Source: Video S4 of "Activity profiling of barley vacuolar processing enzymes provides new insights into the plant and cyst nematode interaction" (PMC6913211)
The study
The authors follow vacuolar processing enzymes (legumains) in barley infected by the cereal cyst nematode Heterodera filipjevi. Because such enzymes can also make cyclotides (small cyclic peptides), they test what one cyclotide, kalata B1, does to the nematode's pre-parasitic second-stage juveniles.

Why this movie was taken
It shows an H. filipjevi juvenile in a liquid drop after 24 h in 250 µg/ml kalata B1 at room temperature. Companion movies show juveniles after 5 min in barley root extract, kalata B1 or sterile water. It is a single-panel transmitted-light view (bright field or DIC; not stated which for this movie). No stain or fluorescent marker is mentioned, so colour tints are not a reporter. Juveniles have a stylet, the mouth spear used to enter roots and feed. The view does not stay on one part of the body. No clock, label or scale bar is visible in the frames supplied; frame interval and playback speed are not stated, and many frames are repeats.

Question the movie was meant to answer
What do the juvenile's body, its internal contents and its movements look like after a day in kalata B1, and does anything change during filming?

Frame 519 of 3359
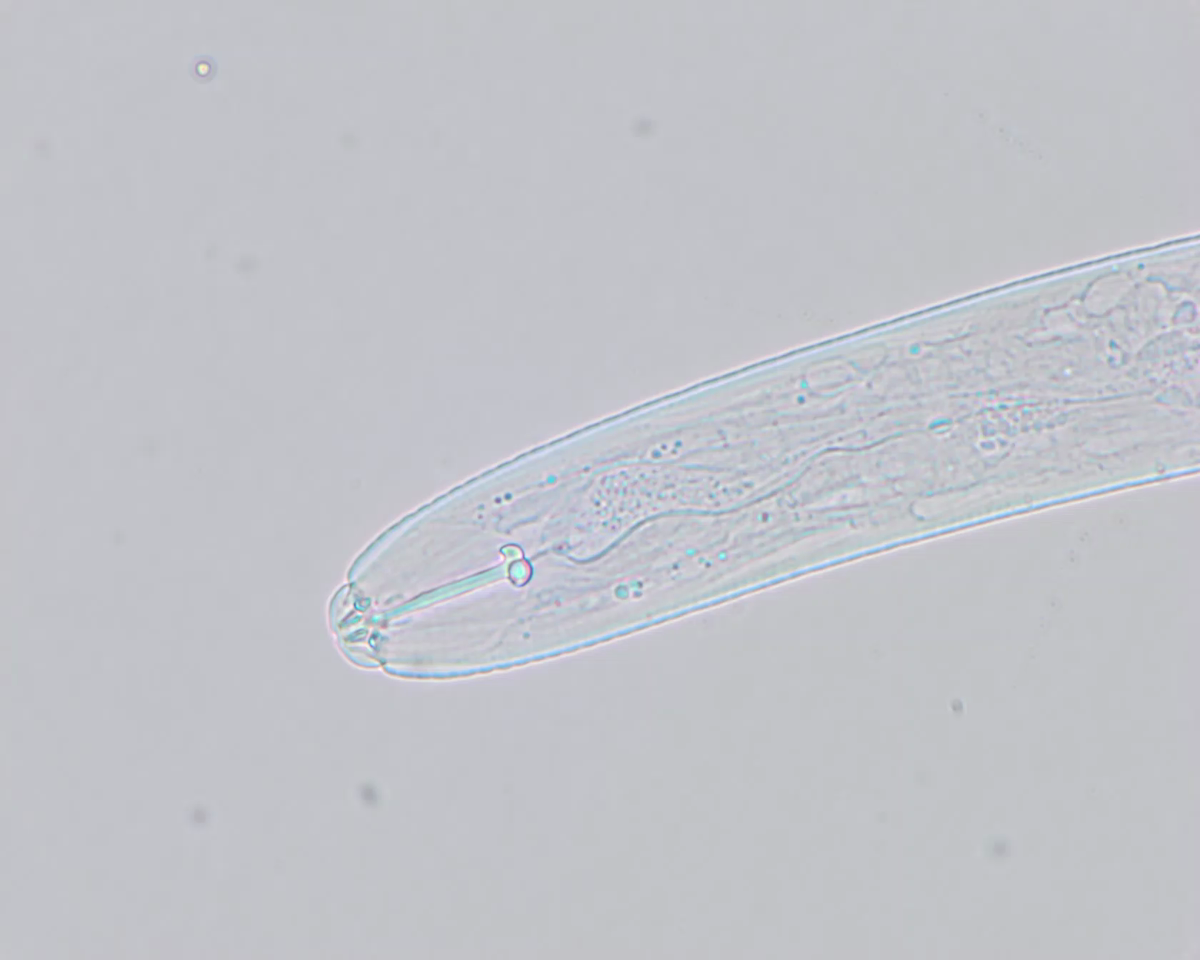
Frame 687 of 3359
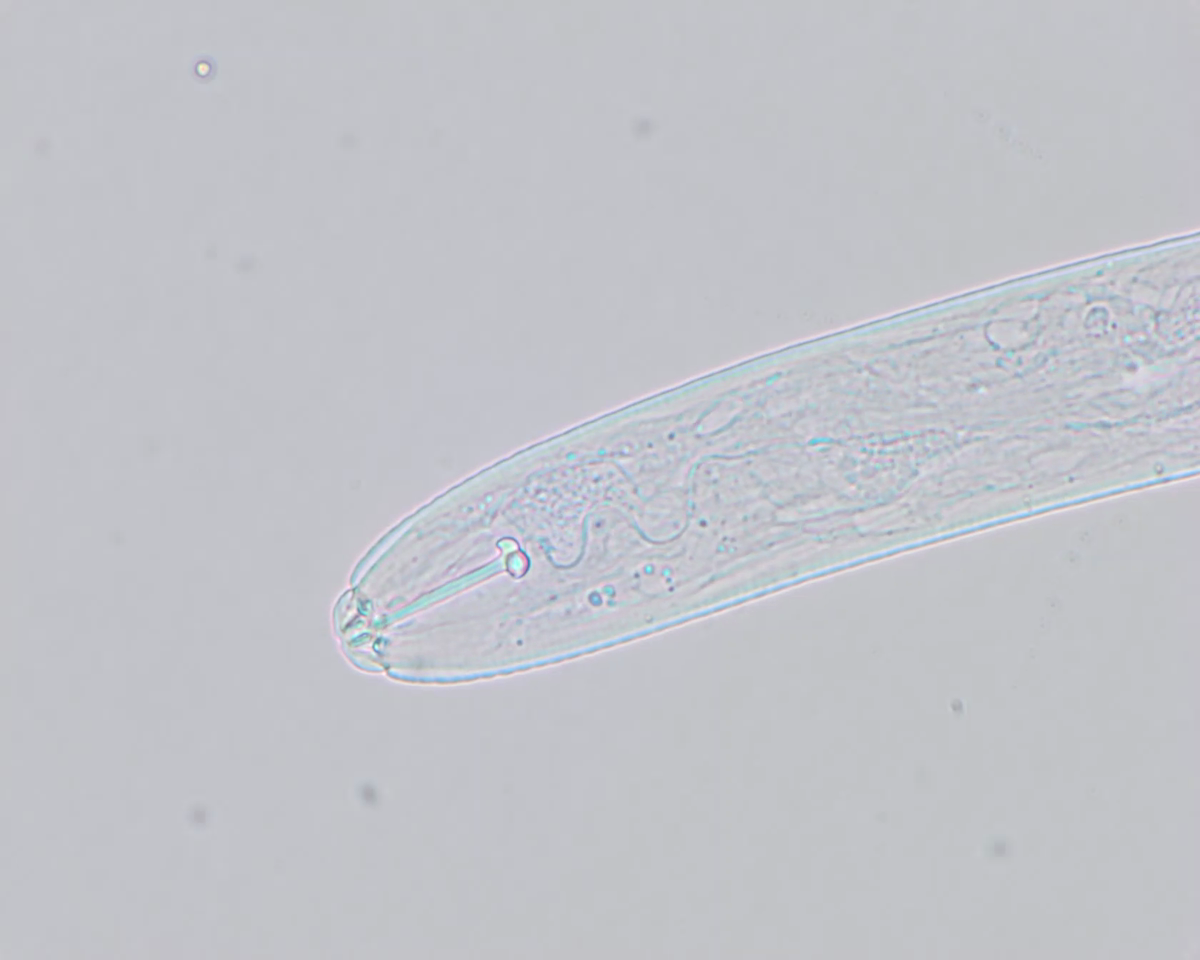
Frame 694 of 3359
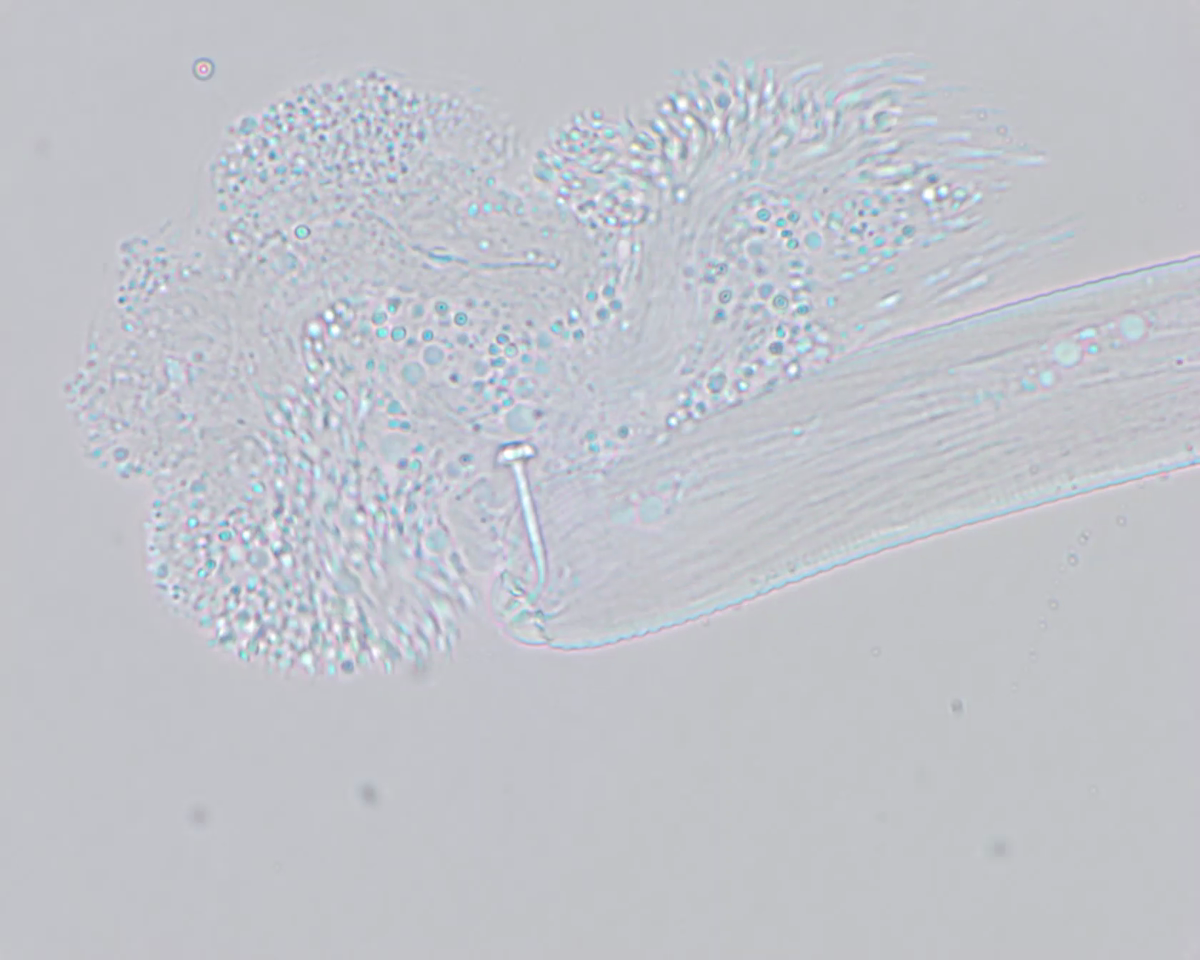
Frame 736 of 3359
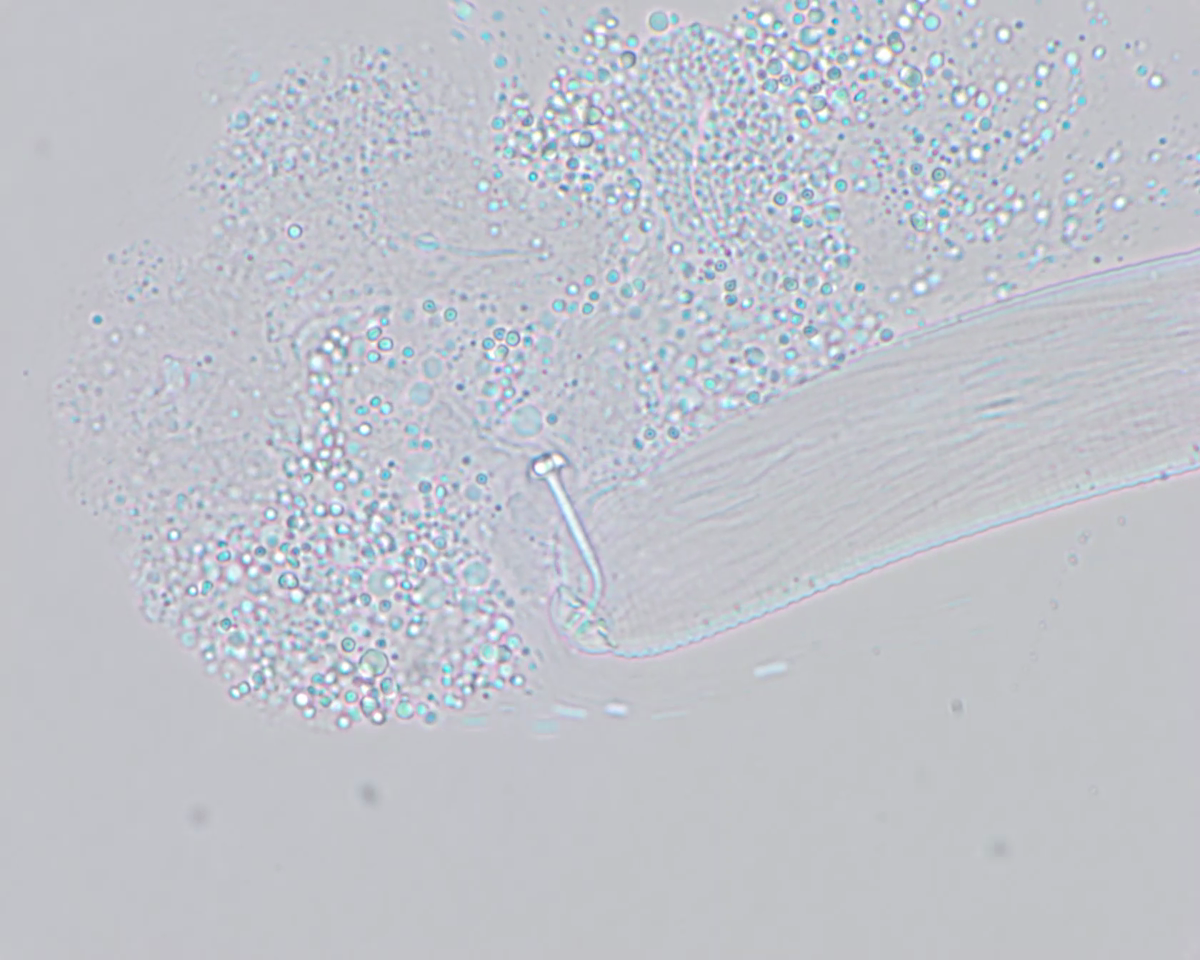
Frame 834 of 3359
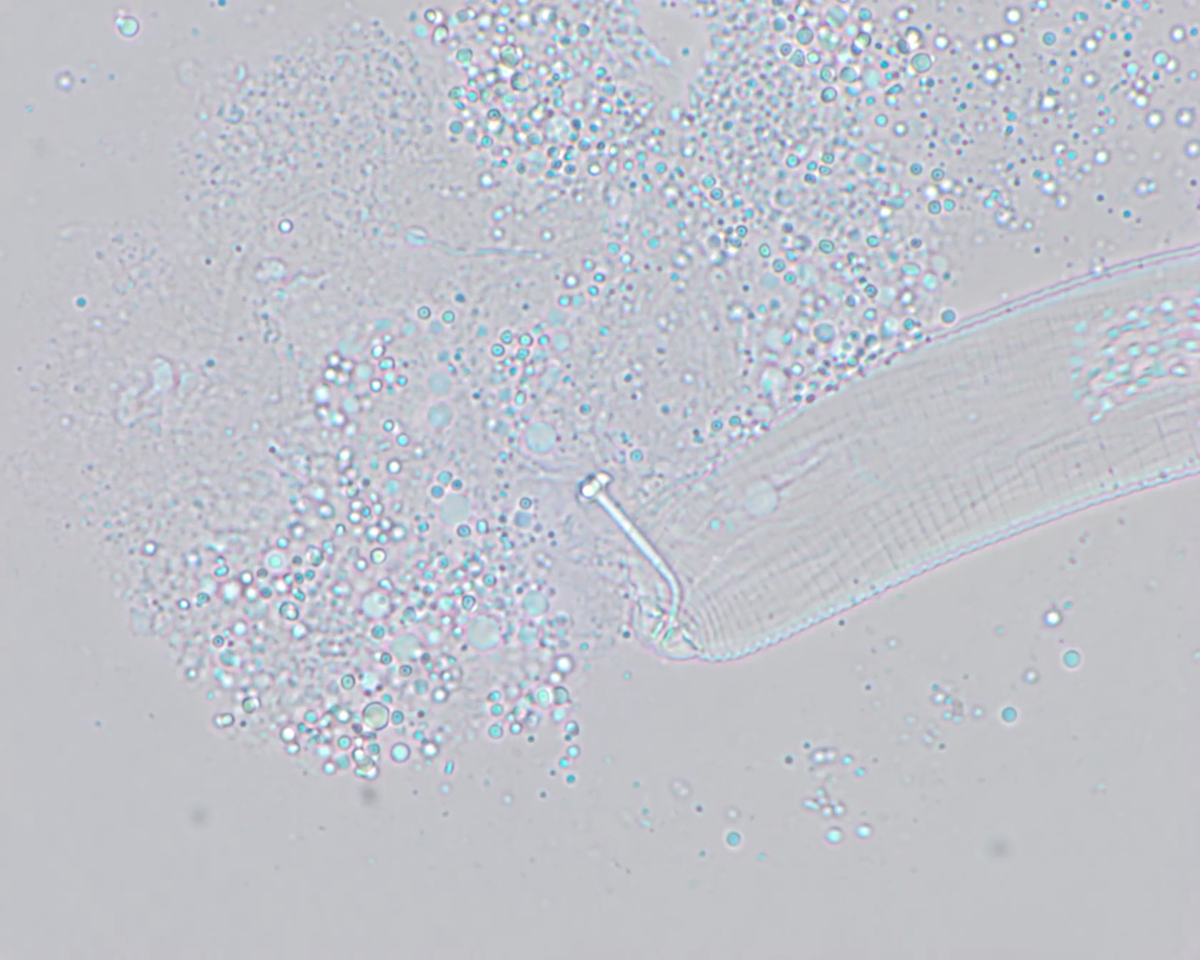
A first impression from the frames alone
Pharynx slides toward the stylet and the food canal buckles before any visible breach. Frames: after a long quiet phase the food canal changes from a gently winding line at 572 to deep loops at 667 and 687. The valve and granules move toward the knobs, the front widens slightly (about 4-5% in the notes), and the stylet stays withdrawn in a nearly stationary head. Inference: contents are driven headward under rising pressure before the wall fails, so this may be a visible precursor of rupture. Osmotic swelling, coverslip settling or a last contraction of hind body-wall muscle could all raise the pressure. The background predicts neither the slide nor the burst, and one juvenile cannot link them to kalata B1.

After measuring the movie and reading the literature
Body contents surge headward just before worm bursts
In the one worm filmed, about 45 movie frames before it bursts near the mouth, its insides surge suddenly toward the head, widening the still-intact front and folding the feeding tube against the mouth spear.

Only one treated juvenile was filmed after 24 h, and it burst once. The tests that would make its last moments a general forerunner of rupture (many animals, 24 h water controls, spacers under any coverslip) cannot be run here. What follows describes one event in one animal.

Before the event the pharynx does not move relative to the stylet: the distance from the knobs to the metacorpal valve stays at 444-446 px from frame 1 to 643. The reported slide is real but starts abruptly between 643 and 649, not at 572. By 685 the distance is 27% shorter and the food canal has gone from nearly straight (tortuosity 1.06) to folded (1.34), by hand tracing. The burst follows at about 691.

At 649 the body is already wider beyond about 360 px from the head while the head third is not; six frames later the head third has widened too. Contents behind this front move headward. Tissue ahead of it first moves a few pixels tailward, a step the note missed; the same test is near zero in the quiet phase. Head and ventral wall hardly move lengthwise, so contents sheared forward inside a nearly fixed tube. Width then stays level while the valve creeps on. After the burst the rear narrows to about 202 px, below its quiet width of 225, so the wall was already under tension.

A pulse from behind is well supported for this animal. Pressure, cause and trigger are inferred. A last contraction of hind muscle is a narrow first choice; dying C. elegans kink their pharynx during death contraction, 24 of 24 worms watched, but backward. External squeezing is a serious rival: a bubble outside the worm changes contrast faster once the slide starts, while sensor dust does not. Slow prior swelling is unresolved, because the worm is broad relative to its stylet compared with water, but so is the S2 worm after 5 min.

Nothing ties the slide to kalata B1. None of the three companion movies shows it, but all are 5 min exposures, and only the water movie gave clean measurements.

The source paper already reports granules moving from the back of the body to the procorpus and the break between stylet and metacorporal pump, and Figure 6d shows a second burst head. Figs 5, 6, 7 and S1 show no pharynx folding that I could see. Pressure-driven evisceration is known. What is left is the abrupt surge and the folded pharynx before failure: a modest mechanical detail of a reported event.

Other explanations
1. Coverslip settling, operator pressure or focus change, about 30%. FOR: the bubble's contrast rises slowly in 1-637 (SD 7.2 to 8.05) and much faster in 643-685 (8.13 to 8.78) while sensor dust stays flat; at 697 bubble and specks change focus. AGAINST: no lateral shift, and the rear widens before the head, where uniform squeezing predicts all at once; pressing further back could still do it. Swelling that lifts the glass would look alike. Coverslips are not mentioned in the Methods passage.
2. Failure of an internal partition in a swollen worm, about 20%. FOR: recoil shows the wall was already stretched. AGAINST: no granule flood in front before 691; tissue moves as a block.
3. Slow osmotic swelling alone, about 5%: area grows only about 0.4% in 1-643. Swelling as background is unresolved: width over head-to-knob length is 1.33-1.35 here and 0.96-1.08 in water, which fits, but 1.31-1.34 in S2 after only 5 min, which does not. Stylet position, tilt and flattening confound that ratio.
4. Focus, rolling or codec artefact, under 5%: landmarks in one body move by different amounts and directions, and the same flow test is near zero in the quiet phase.
5. Ordinary pharyngeal movement, about 5%: knobs stay within about 8 px and water shows no slide. Gentle canal bends are normal in water.

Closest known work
NEAREST: PMC5863043 (opened): dying C. elegans undergo a wave of body-wall muscle contraction, and in 24 of 24 worms watched the pharynx kinks. Same: pharynx deformed during death. Differs: there the head shortens and the pharynx goes backward into the gut, with no rupture in the passages read; tail-to-head waves occur in older worms. LEFT AS NEW: headward packing of the pharynx before a burst, in one cyst nematode juvenile.
PMC6913211 (source, opened): same movie; see above.
PMC8180098 (opened): internal pressure ruptures and eviscerates worms once proteinases weaken the cuticle; no forerunner in the passages found.
PMC6929653 (opened): H. glycines juveniles killed by fosthiazate have a shorter head-to-gland distance (155 v 199 um) with whole-body shortening; endpoint only.
PMC4892604 (opened): oxalic acid vacuoles in M. incognita; no rupture in the passages found.

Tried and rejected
Slide starting at 572: rejected, distance flat to 643. Stage shift: rejected. Automatic valve and granule-cluster tracking after 655 failed (correlations 0.3-0.6), so positions were hand-read. First wall-dot track jumped after 655; redone with a narrow search. First post-burst width by edge finding was spoiled by debris, with medians of 244-248 px at 703-727, opposite to a recoil; straightened images show those edges were debris. Width-to-stylet ratio as a test of swelling: inconclusive because S2 matches S4. S2 near-knob track drifted; an earlier script crashed. Bubble focus trend is unexplained and counts against a purely internal cause. Frame rate unknown and only every sixth frame kept, so no speeds, and event times are good to about 6 frames.

